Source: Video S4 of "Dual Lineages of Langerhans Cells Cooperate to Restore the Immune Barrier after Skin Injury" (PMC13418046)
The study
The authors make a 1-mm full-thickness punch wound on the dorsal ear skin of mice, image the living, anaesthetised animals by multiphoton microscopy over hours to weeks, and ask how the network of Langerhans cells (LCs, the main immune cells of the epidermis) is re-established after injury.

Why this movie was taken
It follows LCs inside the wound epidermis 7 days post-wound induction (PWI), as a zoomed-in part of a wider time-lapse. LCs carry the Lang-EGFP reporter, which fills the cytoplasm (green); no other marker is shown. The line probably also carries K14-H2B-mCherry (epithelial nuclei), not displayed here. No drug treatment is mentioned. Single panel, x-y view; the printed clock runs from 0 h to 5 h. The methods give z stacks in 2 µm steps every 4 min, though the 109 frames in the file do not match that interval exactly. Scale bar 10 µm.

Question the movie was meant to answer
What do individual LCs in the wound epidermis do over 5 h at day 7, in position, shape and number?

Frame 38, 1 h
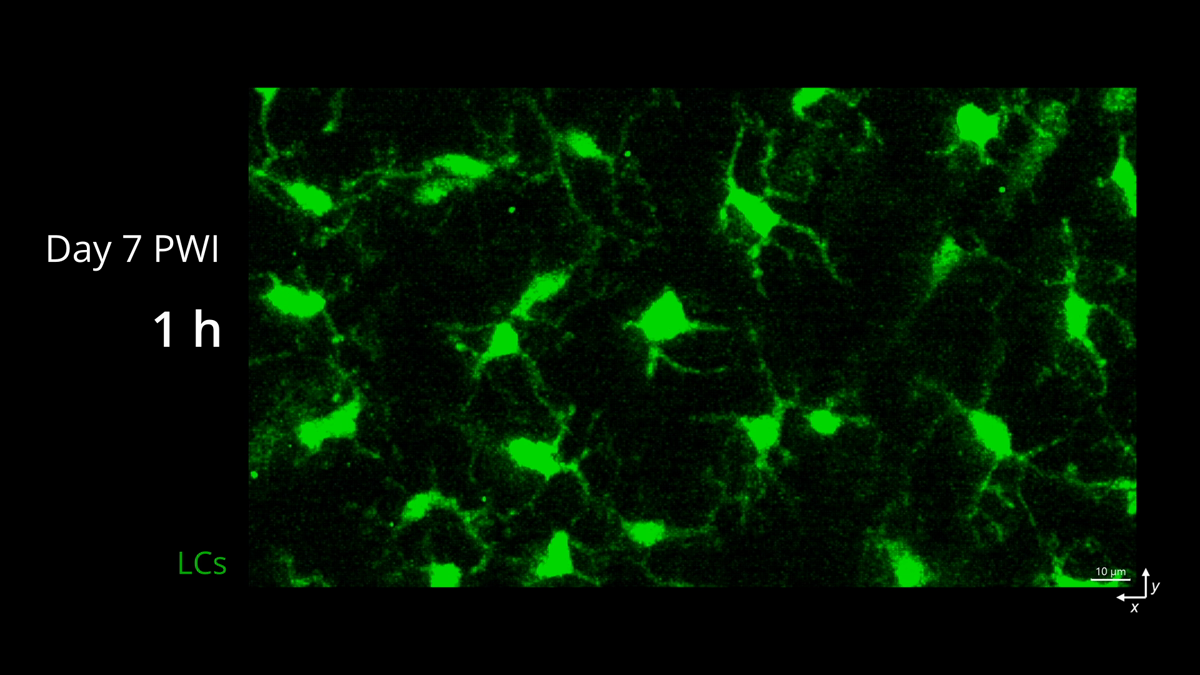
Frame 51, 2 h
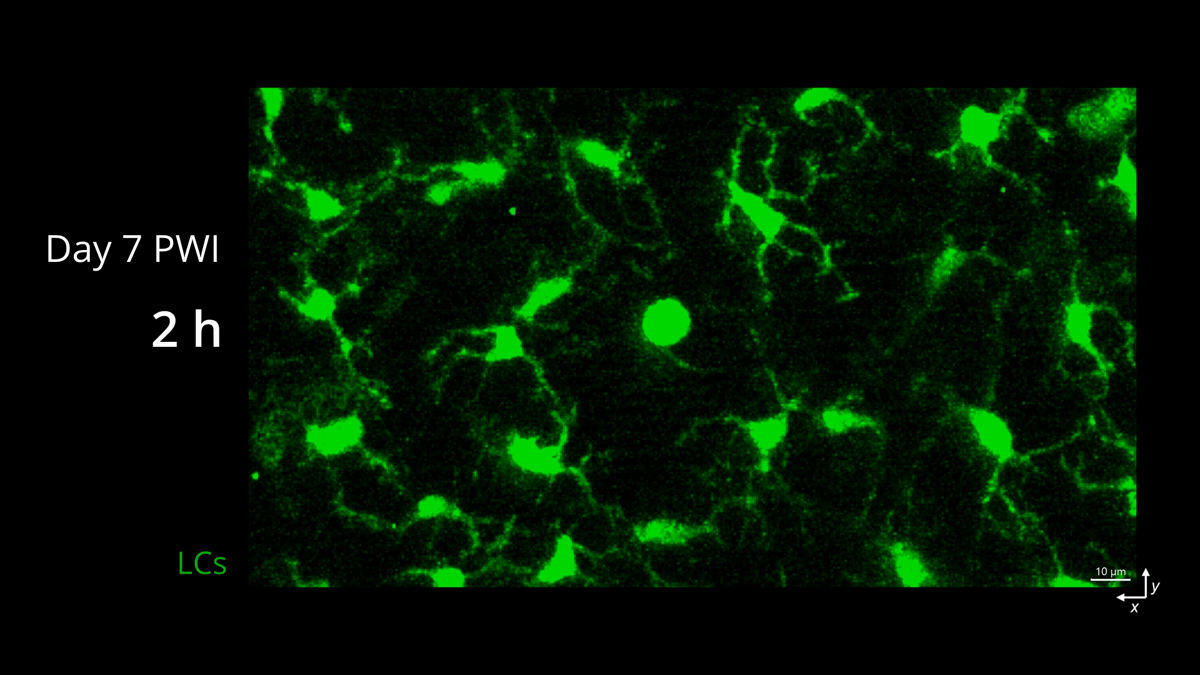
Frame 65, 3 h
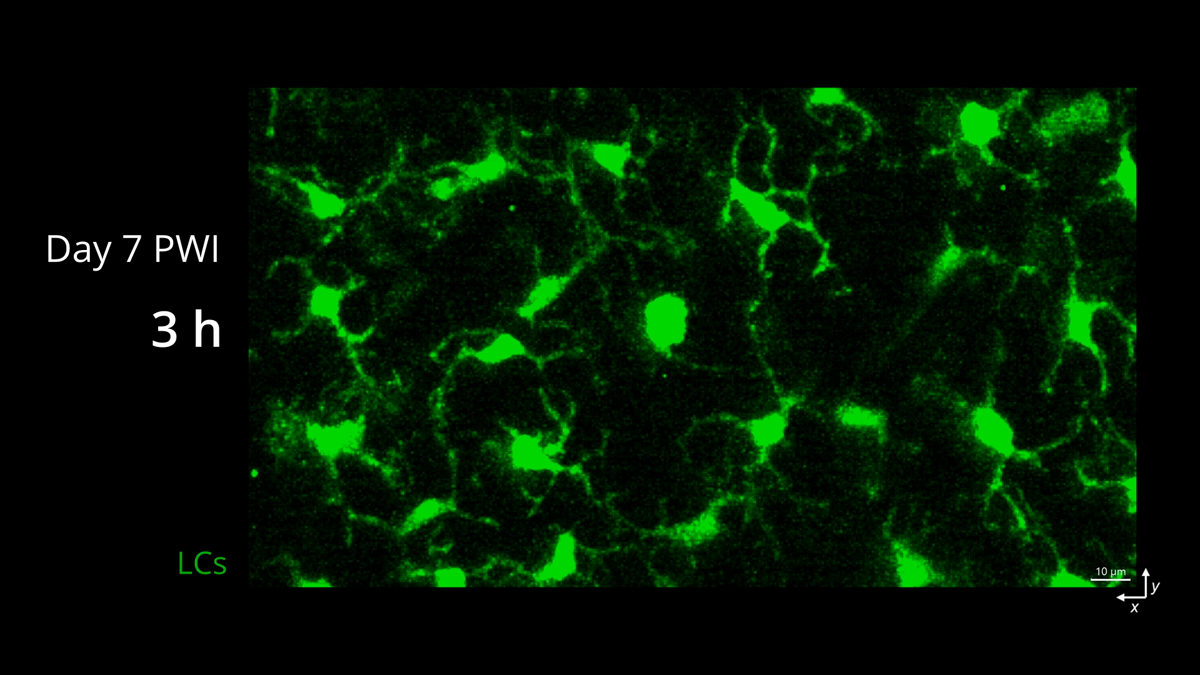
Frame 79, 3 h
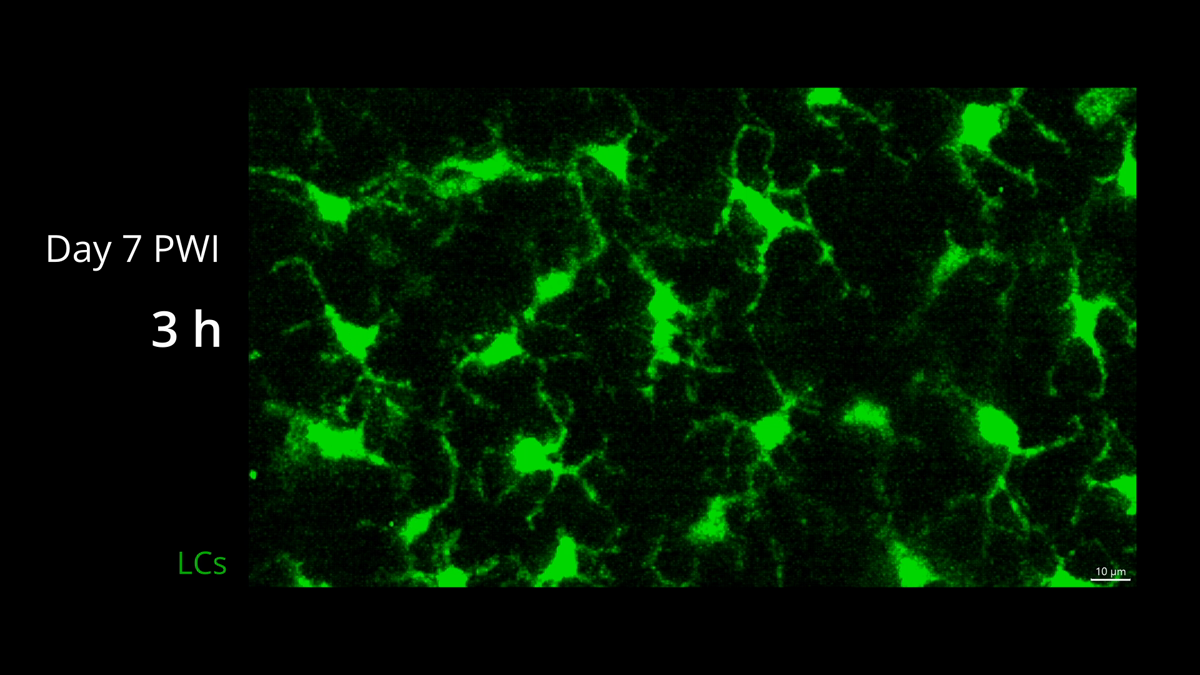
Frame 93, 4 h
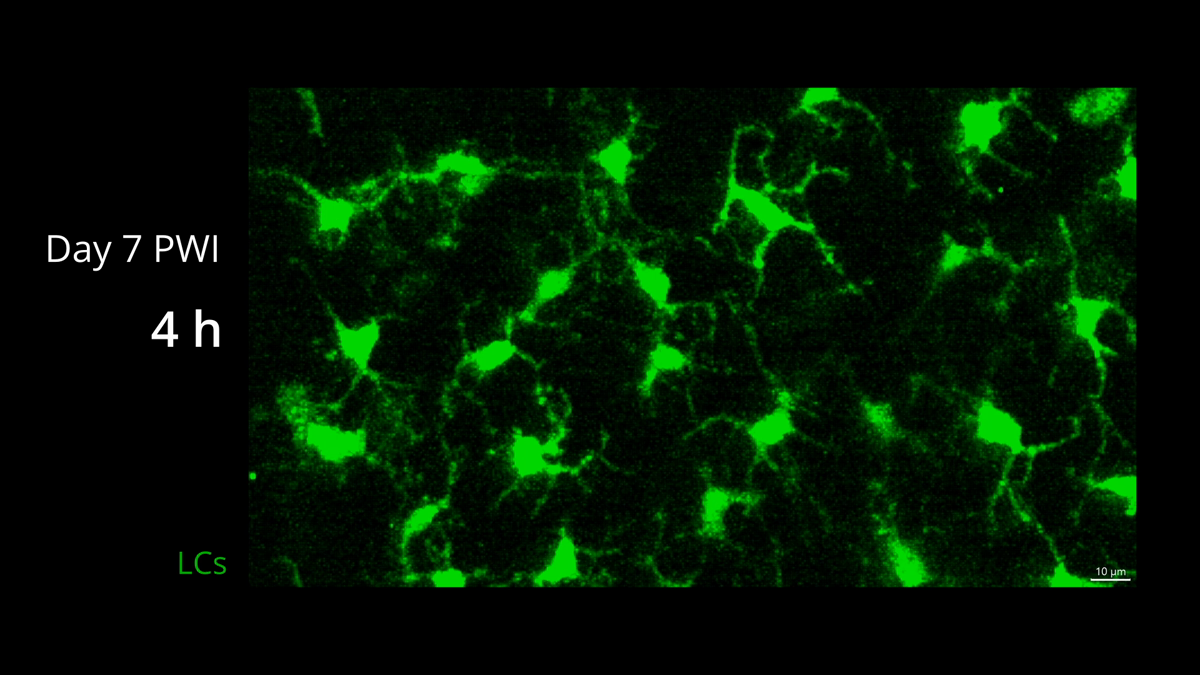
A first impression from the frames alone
A dendritic Langerhans cell dismantles its arms, divides inside the wound, and regrows dendrites before the daughters part. Seen: the cell has branched arms to about frame 34, is spherical by frames 44-53, elongates with a waist at 56-68, sprouts many short dendrites at 75-81 while still one two-lobed body, shows a gap near 84-90, and ends as two dendritic cells about 26 µm apart. At roughly 20 frames per clock hour, first waist to visible gap takes over an hour. Inference: an already differentiated cell re-enters the cycle, and dendrite regrowth does not wait for daughter separation. This supports refilling by local division of dendritic cells, not only by entry of undifferentiated precursors. One event gives no rate.

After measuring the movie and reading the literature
Dividing skin immune cells regrow arms before separating
In one healing mouse wound, branched Langerhans cells pulled in nearly all their arms, rounded up and divided, and in 4 of 5 divisions that could be judged new arms grew while the two bodies still touched; the paper reports the divisions, but I found no description of this order in the passages read.

What cannot be tested comes first: these files have no depth stacks, no membrane or nuclear marker, a saturated display and, as far as can be told, one animal. They can show when daughter bodies move apart, not when they are sealed from each other.

Langerhans cells are branched immune cells of the epidermis. Seven days after a punch wound, one such cell keeps its arms until about frame 34, then retracts nearly all of them and becomes a smooth sphere. Body area rises from about 85 to 115-120 µm² while arm length falls from about 45 to about 12 µm. It elongates at 56-57, shows a notch, and stays as a short peanut for about 45 min. Arms then surge: 26 µm at frame 70, 64 at 73, 79 at 76. The bodies separate at 82, and by 109 two branched cells lie about 27 µm apart. The observation holds.

Some measurements go against the original wording. A dim line between the lobes appears at 74-75, only two or three frames after the surge begins, fills again at 76-77 and 79, then stays. So 'still one body' is not secure. The arm measure is noisy. Arm loss is incomplete: one thin process seems to persist, though it almost vanishes at 52-54.

Video S3 shows this cell, arrowed by the authors, and five more. Arms clearly precede body separation in 4 of 6 arrowed cells, weakly in 1, and 1 cannot be judged. One of the four has a touching neighbour, which weakens it. The five others were judged by eye. A tuned search for rounded cells gave hits only on the wound side, but it was uncurated and is weak evidence.

The simplest reading is ordinary mitosis followed by re-spreading. Resident origin is inferred from the paper's lineage data, not seen. What drives regrowth is untested.

The source paper already reports LC division in the wound at day 7, in Fig. 3D,E and Videos S3-S4, with Ki67 staining. I could read the Fig. 3 caption but not open the figure. The nearest paper opened describes repopulating microglia, which keep processes while dividing and are branched before they separate. Two older LC papers were not readable, so priority is uncertain. What may remain new is modest: arm withdrawal followed by regrowth within tens of minutes, in a handful of wound LCs.

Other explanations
(1) A second LC rising from another depth: about 3%. Depth stacks, the decisive test, were not available. Against: one smooth sphere pinches and the lobes move off along one axis, and other arrowed cells do likewise. For: the top-arrow cell has a touching neighbour before rounding.
(2) Rounding from death or phototoxicity: under 2%. Both products stay bright, branch and move.
(3) Movie artefact: under 1%. No exact repeats; same event in the separately rendered Video S3.
(4) Daughters already sealed before sprouting, the cleft hidden by saturation or projection: about 55%. A notch is visible 13 or more frames before sprouting and a dim line 2-3 frames after the surge starts. This would remove 'before cytokinesis' but not 'before the bodies part'.
(5) The persistent thin process belongs to a neighbour or another depth: about 35%. Its base meets the body in most frames but is nearly lost at 52-54.

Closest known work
Nearest opened: PMC8341987 (opened in passages). Repopulating mouse microglia imaged every 4 h: processes maintained during division in 95%, new cells ramified the same day in 82%, doublets ramified before separating. Same: a branched resident macrophage divides locally and the touching pair is already branched. Left as new: near-complete arm withdrawal, then regrowth within tens of minutes, in wound LCs.
PMC13418046 (source, opened in passages): same movie and cell; reports LC division, order not described in passages read.
PMC7619237 (opened in passages): some endothelial cells keep protrusions through mitosis, less protrusive ones retract and round; different cell type.
PMC4640173 (opened in passages): LC proliferation and network density; no shape sequence found.
PMC13748888 (opened in passages): cycling LC cluster by sequencing; no division sequence found.
PMC2806478 and PMC3754858 (LC proliferation; LC fate mapping): tried, not in the open collection; either could already describe the order.

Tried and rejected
Repeated frames: none exact. Background differences at lags 1, 2 and 3 were similar, so no simple blending was shown, but why the file has 109 frames is unexplained.
Waist width by row was misleading once side branches filled rows; used only for the dim line, which itself came and went at 74-81.
Rounded-cell search in S3: the first setting found nothing and missed the known cell. After tuning on the known cell it gave 17 tracks of at least 4 frames, all on the wound side, none outside (11,360 versus 3,323 cell-frames). Most tracks are uncurated and some run too long or too intermittently to be one division; tuning was on one wound cell. It is neither a division count nor a firm negative control.
Order of sprouting and separation in the five other cells was judged by eye at lower resolution, not measured.

